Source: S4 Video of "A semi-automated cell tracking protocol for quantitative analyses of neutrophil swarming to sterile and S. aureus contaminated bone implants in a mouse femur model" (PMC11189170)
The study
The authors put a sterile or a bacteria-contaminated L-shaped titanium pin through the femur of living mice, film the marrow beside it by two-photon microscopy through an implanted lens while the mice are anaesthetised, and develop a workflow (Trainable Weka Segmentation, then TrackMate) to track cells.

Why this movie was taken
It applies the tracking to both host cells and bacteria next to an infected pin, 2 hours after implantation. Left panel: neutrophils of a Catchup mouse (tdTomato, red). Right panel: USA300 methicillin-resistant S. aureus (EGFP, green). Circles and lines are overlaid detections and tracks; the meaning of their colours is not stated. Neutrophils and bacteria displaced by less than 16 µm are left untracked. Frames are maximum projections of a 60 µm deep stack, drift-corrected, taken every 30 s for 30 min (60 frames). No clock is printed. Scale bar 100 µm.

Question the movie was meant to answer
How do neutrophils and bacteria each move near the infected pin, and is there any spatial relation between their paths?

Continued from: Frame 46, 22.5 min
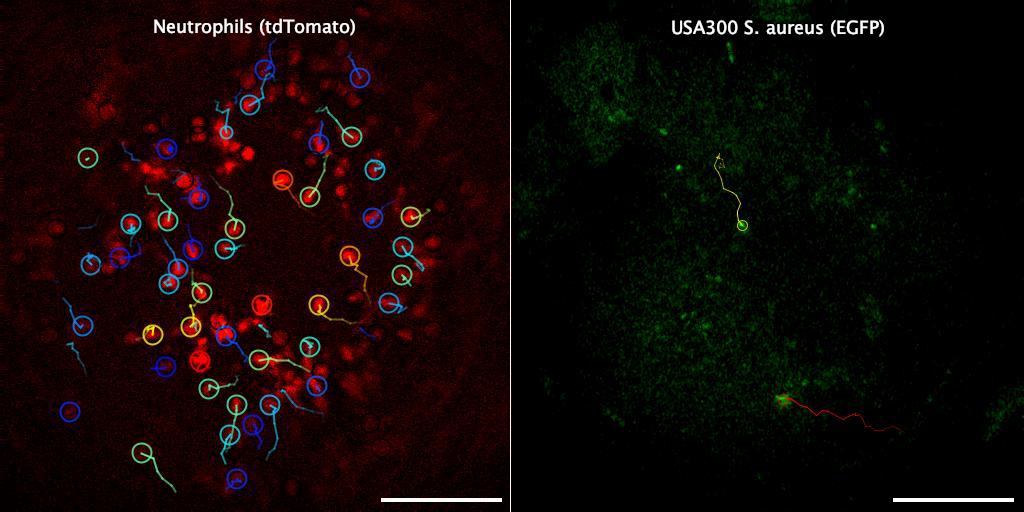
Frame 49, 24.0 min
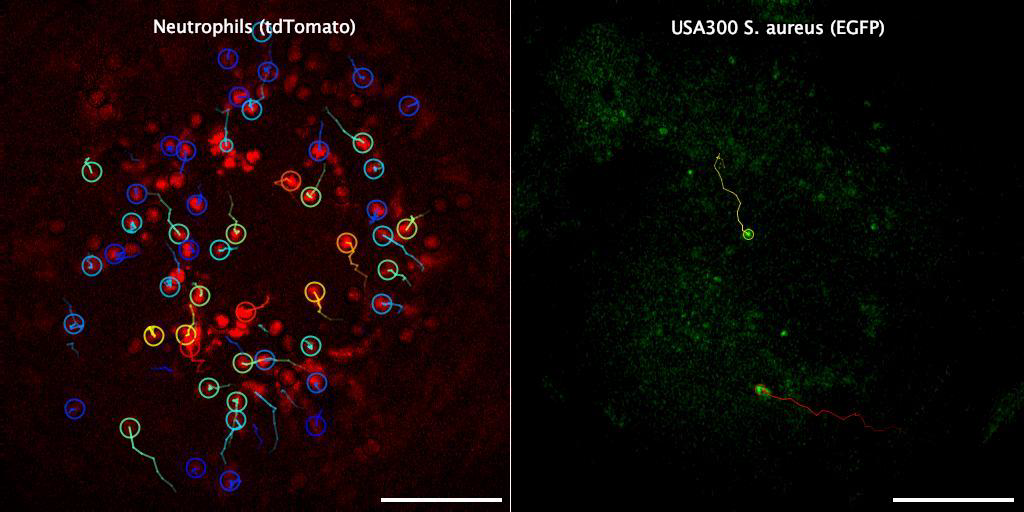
The second tracked S. aureus signal now sits squarely on a neutrophil. The cell that met its path from below turns with it: both travel about 17 µm inward by 23.5 min, the EGFP within about 1 µm of a tdTomato peak at 23.0–23.5 min, and both slow from about 10 to 6 µm per half-minute. That favours attachment or uptake over the simple crossing I allowed last time. The cell's track is lost at 24.0 min, however, and the bacteria were already moving before they met, so an identity swap onto the dim original carrier is possible.

The first carrier neutrophil almost stalls, moving about 4 µm, while its bacteria cover about 9 µm and slow too, going from behind the cell centre to nearly over it. Cargo is probably shifting within or along a cell that is pausing.

In the lower group, one neutrophil pulls about 14 µm into the crowd, and another closes from about 28 to 10 µm of a neighbour. This is local compaction, still not clear swarming.

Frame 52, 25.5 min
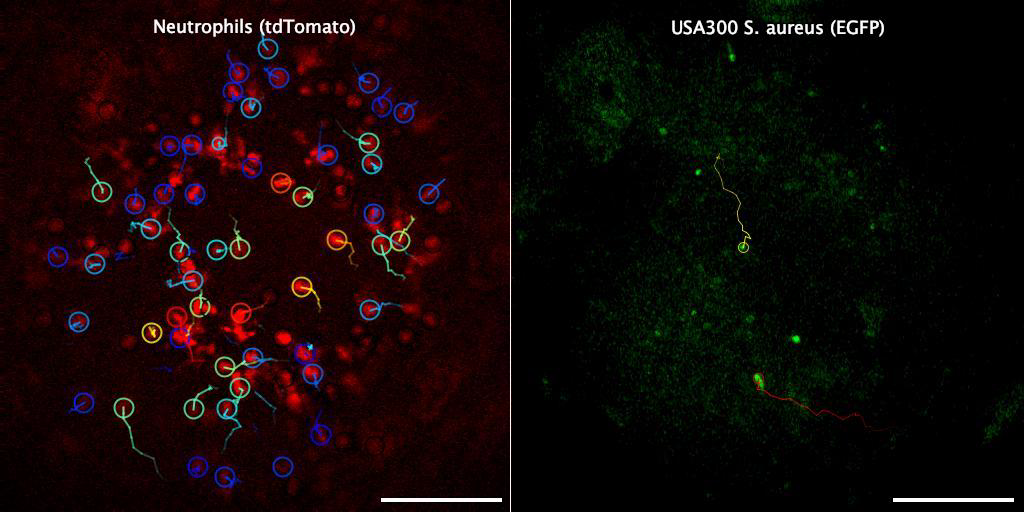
A third S. aureus signal now appears to ride a neutrophil, so carriage probably extends beyond the tracked bacteria. This untracked EGFP spot and the neutrophil beneath it, near the lower group, both shift about 11 µm outward, mainly in the last minute, and end superimposed. My earlier remark that the other spots stay put no longer covers it; the 16 µm filter can hide such short trips. The spot brightens too, but so do several others, so that probably reflects depth rather than growth.

The first carrier neutrophil hesitates, then steps about 9 µm at the end, and its bacteria follow the same rhythm. They move from near the cell's centre to about 7 µm off it, perhaps being held at its edge.

The second bacteria slow to about 8 µm in 1.5 min, turning further inward. A neutrophil stays within a few micrometres until they edge away, but its circle probably jumped there from another cell, so the carrier's identity stays uncertain.

Other neutrophils keep diverging: two crawl about 18 µm inward, while another leaves the lower group by about 21 µm.

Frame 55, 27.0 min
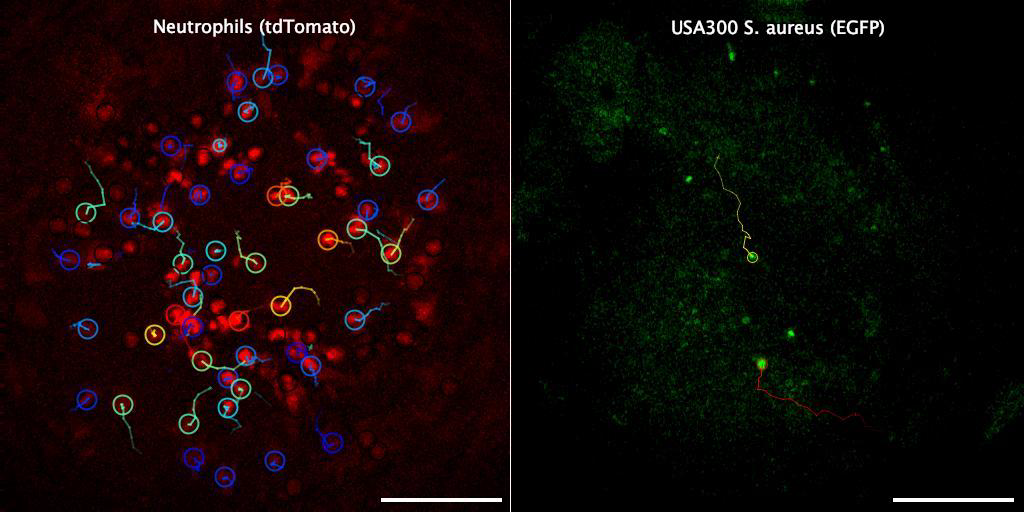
The first carrier neutrophil seems to stretch out ahead of its bacteria. Its brighter front surges about 11 µm between 26.0 and 26.5 min and covers about 19 µm in all, while the S. aureus advance in smaller, even steps totalling about 11 µm in the same direction. The gap grows from about 6 to 13 µm, beyond a rounded cell's edge, but dim tdTomato stays under the bacteria and between them and the bright body. Bacteria on a stretched rear fit this well; two touching dim cells, with the circle jumping from one to the other, would look similar.

The third pair strengthens: EGFP and neutrophil pause until 26.0 min, then reverse inward together by about 5–7 µm.

The second bacteria move about 11 µm inward, leaving their latest neighbours and ending about 8 µm behind another neutrophil, so no single tracked cell explains the whole path. Their two-part signal becomes rounder, perhaps because it and its companion now overlap.

Other neutrophils keep independent courses: one arcs 23 µm toward the lower group, while another leaves it by about 20 µm.

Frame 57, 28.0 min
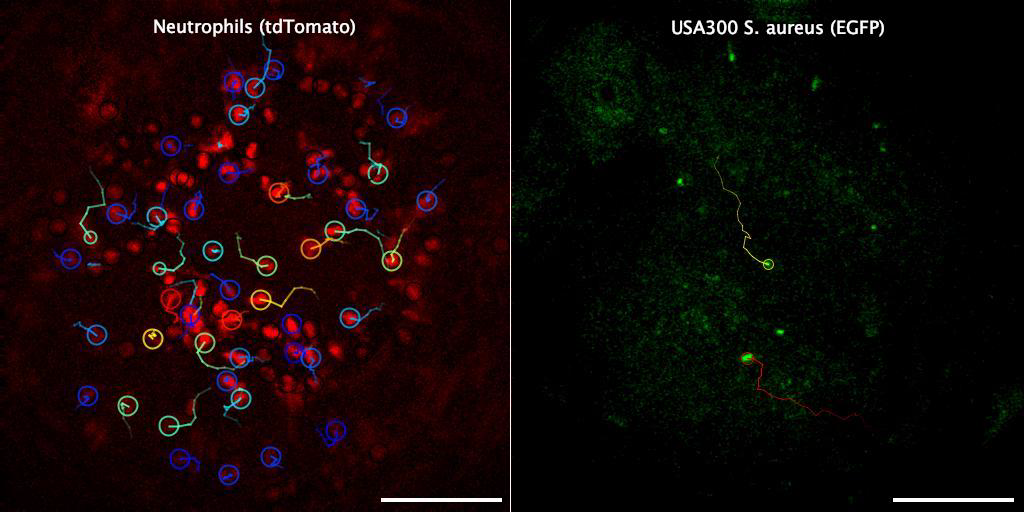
The first carrier neutrophil draws its bacteria along again. The cell advances about 10 µm and the S. aureus about 14 µm the same way, shrinking the gap from 13 to 9 µm. At 27.5 min a dim strip of tdTomato runs from the bacteria to the brighter cell body, as expected for cargo on a stretched rear being retracted, although two touching cells could also make it.

The third pair moves inward together about 6–9 µm, mostly in the first half-minute, keeping bacteria over the cell, so carriage there gains support. A fourth, untracked EGFP spot near the inner marrow shifts about 7 µm while lying within 2 µm of a tdTomato peak, so another neutrophil may hold bacteria.

The second bacteria travel about 14 µm inward and resolve into a short row of spots at 27.5 min. That suggests several clumps rearranging, probably in or on one host rather than multiplying. They cross a tracked neutrophil that moves only about 5 µm, so it is not yet a convincing carrier.

Neutrophils without evident EGFP crawl just as fast: two cover 16–19 µm inward, one behind the other, while another moves 16 µm sideways along the lower margin.

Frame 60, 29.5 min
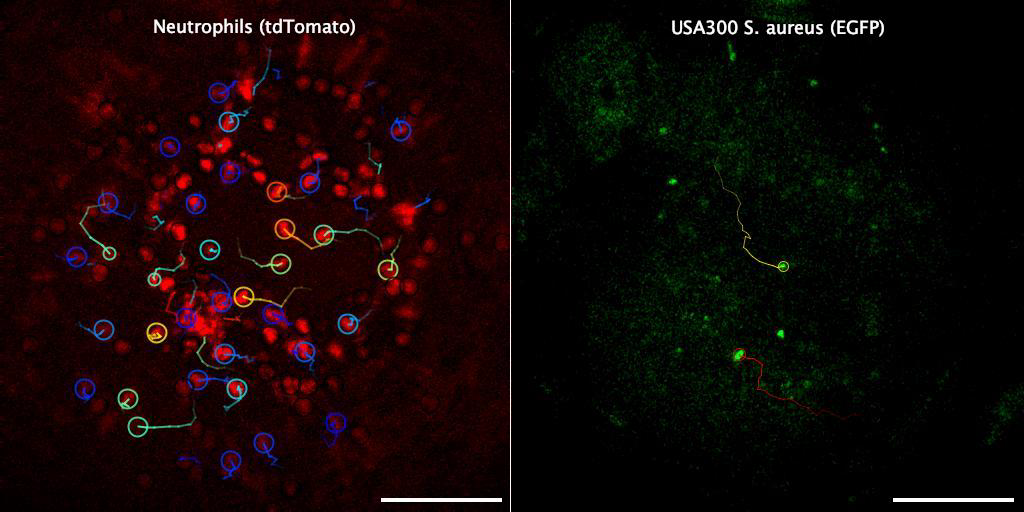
Neutrophils in the lower group condense into a bright, irregular mass roughly 35 µm across, the clearest clustering in the film. Several converge by 28.5 min, their tdTomato blends by 29.0 min, and the body persists to the end. Faint EGFP specks nearby could mark a bacterial cue, but two smaller blends appear elsewhere, so overlap in depth remains possible. Two final frames cannot establish swarming.

The second tracked S. aureus gain a better carrier: the neutrophil I called unconvincing last time moves about 13 µm while the bacteria move 8 µm the same way, ending within a few micrometres. Their clump reorients, perhaps with its host. The first pair covers 12–13 µm together, still 8 µm apart, and the third pair pauses together.

Other neutrophils crawl independently, two covering about 25 µm in different directions. Overall, bacterial paths at times match individual neutrophils, supporting likely carriage, but travelling neutrophils do not clearly home on the tracked bacteria, and uptake remains unproven.

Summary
Marrow neutrophils beside the infected pin patrol in bursts while non-motile S. aureus move mainly when something carries them. From 0 to 9.5 min, crawling neutrophils reach roughly 10–15 µm/min next to cells that stay put, far above the 1.5 µm/min reported in resting marrow [PMC7683517]. Most tracked cells end nearer the sparse inner marrow, arriving from every side, but others turn or leave. The lower group mostly exchanges members, then condenses into a bright mass about 35 µm long at 29.0–29.5 min, too late to establish swarming.

The first tracked S. aureus lie on a neutrophil from the start, linger with it for about 16 min as a neighbour touches and withdraws, then leave. Bacteria and cell turn together by 21.0 min and slow by 24.0 min; the cell then seems to stretch, with bacteria at its rear. The second S. aureus signal travels from about 11.5 min without an evident neutrophil, overlaps dim tdTomato from 19.0 min and ends over a neutrophil. An untracked third spot makes short trips with a neutrophil after 24 min. Uptake, killing and relay signalling are known from other work, not shown here.

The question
The movie answers it partly. Neutrophil movement is clear: fast, intermittent and biased inward, with about four-fifths of roughly 100 tracks ending nearer the field's centre, where under half would by chance. Only two S. aureus signals have tracks. One changes from lingering to travel, with a net shift of about 105 µm after 16.5 min; the other shifts about 150 µm from 11.5 min. Both average roughly 8 µm/min net, slower than the quickest neutrophils.

The paths are spatially related. The two panels are up to 6 µm out of register in the first half; once they are aligned, the first bacteria stay within about 5 µm of the centre of local tdTomato throughout, much closer than chance, and their shared departure, turn and slowing (16.5–22.5 min) make carriage the best reading. The second pairing is convincing only late. Travelling neutrophils do not evidently home on either signal. Depth projection, identity swaps and the 16 µm filter limit certainty, and the unseen pin prevents a test of attraction to it.

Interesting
1. The first bacteria's host switches from lingering to sustained travel near 16.5 min. Release from neighbours, handover to another cell or a new cue could trigger this. It could spread live bacteria, as S. aureus can survive inside neutrophils [PMC6628357]. I am confident of the switch and fairly confident of carriage, not of uptake. Three-dimensional imaging with a membrane dye, a phagosomal pH sensor and a bacterial viability reporter would test uptake and survival.

2. The second signal travels for about 7 min as a faint, elongated patch before tdTomato clearly overlaps it, then accompanies different neutrophils. A monocyte, macrophage or dim neutrophil could carry it, perhaps with handover. Confidence is low for the early part, since several fixed spots here glow in both channels and a moving autofluorescent cell could look similar. Labelling monocytes and macrophages, plus spectral controls, would separate these options.

3. Neutrophils fill the inner marrow: bright cells within 60 µm of the centre rise from about 1 to 8 while the outer field changes little. Inward crawling could supply them, though a depth shift could also reveal cells. The bias is secure here but may not be specific to infection, because a smaller set of tracks beside a sterile pin at the same age also runs mostly inward. Injury signals or vascular guidance would fit both. Mapping the pin and vessels, longer imaging and LTB4-receptor blockade would test it.

